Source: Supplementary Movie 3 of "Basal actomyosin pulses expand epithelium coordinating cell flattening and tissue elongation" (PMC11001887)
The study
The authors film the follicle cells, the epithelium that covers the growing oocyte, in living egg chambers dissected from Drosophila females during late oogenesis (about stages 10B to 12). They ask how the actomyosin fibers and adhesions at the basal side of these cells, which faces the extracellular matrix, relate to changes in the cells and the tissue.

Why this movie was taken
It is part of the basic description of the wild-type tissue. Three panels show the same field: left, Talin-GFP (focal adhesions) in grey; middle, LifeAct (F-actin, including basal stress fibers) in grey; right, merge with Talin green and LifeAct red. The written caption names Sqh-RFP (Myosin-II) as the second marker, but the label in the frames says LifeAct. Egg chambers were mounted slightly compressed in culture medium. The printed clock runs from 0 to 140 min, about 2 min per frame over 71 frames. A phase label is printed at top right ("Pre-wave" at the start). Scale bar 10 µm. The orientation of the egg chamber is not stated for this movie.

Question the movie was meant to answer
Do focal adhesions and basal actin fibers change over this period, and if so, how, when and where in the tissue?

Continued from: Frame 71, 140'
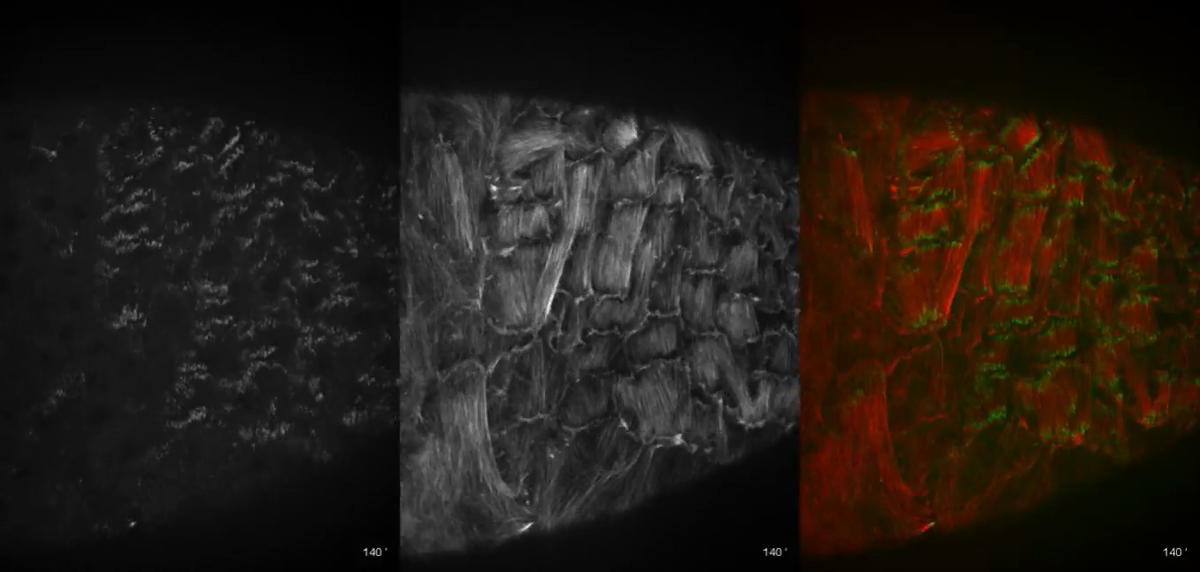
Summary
Follicle cells hold the basement membrane through Talin-containing adhesions at the ends of basal actin bundles. At 0' most cells are anchored this way, except on one flank away from the pole. By about 22' bright Talin clusters have halved across the tissue, and fibers thin. Until about 88' individual cells build and lose bundles out of step, while Talin keeps falling away from the pole but partly recovers nearer it by 70'. Dark gaps with curled actin edges open between some cells around 84' to 88'. From about 94' to 104' many cells rebuild dense, compact bundles, and Talin rises with them, most steeply from 104' to 112'. From about 100' the epithelium spreads: by 140' cells far from the pole have slid about 14 µm away from it, against 3 to 4 µm near it. Cell faces from mid-tissue to the pole become broad blocks with comb-like Talin rows, while farther away Talin is sparse. The early fiber-free flank later shows fibers, so its state was reversible or partly a focal effect. Tension was not measured; I infer it from bundle and adhesion structure.

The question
Partly answered. Adhesions and fibers decline early (compare 0' and 34'), turn over cell by cell at low Talin until about 88', then rise together and return with a different organisation, as broad arrays and Talin combs (118'). In the half nearer the pole, Talin clusters cover about 9% of the area at 0', 4% at 22' and 9% again at 112'; in the other half they recover only to about 5%. Diffuse Talin fades throughout, so bleaching cannot produce the rise. The return coincides with tissue spreading, with about 20% more area near the pole and slight compression farther away. The tapering pole is probably posterior, as marked in companion wild-type movies of similar fields. What stays unclear is whether the change travels as a wave: I saw no convincing front, and the later Talin border is carried by its cells. Nuclei visible in the Talin haze and an abrupt shift near 88' show that focus contributes to the middle period. This is one egg chamber.

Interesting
1. The tissue lengthens unevenly from about 100', just as fibers and adhesions return. Pole-side cells may spread actively, or a growing oocyte may stretch the epithelium and so promote adhesion. Confident in the uneven movement, unsure of the cause; curvature and focus may affect its size. Test by tracking cells in z-stacks while measuring oocyte volume, and by blocking nurse-cell dumping.

2. Rebuilt adhesions form comb-like rows across cell ends instead of the separate clusters of 0', and farther from the pole the clearest fibers keep only a few Talin clusters at their tips. Cells may spread load over many anchors as their faces broaden. Confident in the rearrangement, unsure of its function. Test by partial Talin knockdown or reduced Myosin-II activity, measuring comb length and fiber spacing, with laser cuts to measure tension.

3. Many cells strengthen together after about 94', after an hour of unsynchronised cycling. A shared hormonal or mechanical cue might coordinate them. Moderate confidence, because focus also shifts. Test with Myosin-II and calcium reporters in z-stacks, and by altering ecdysone signalling or compression.

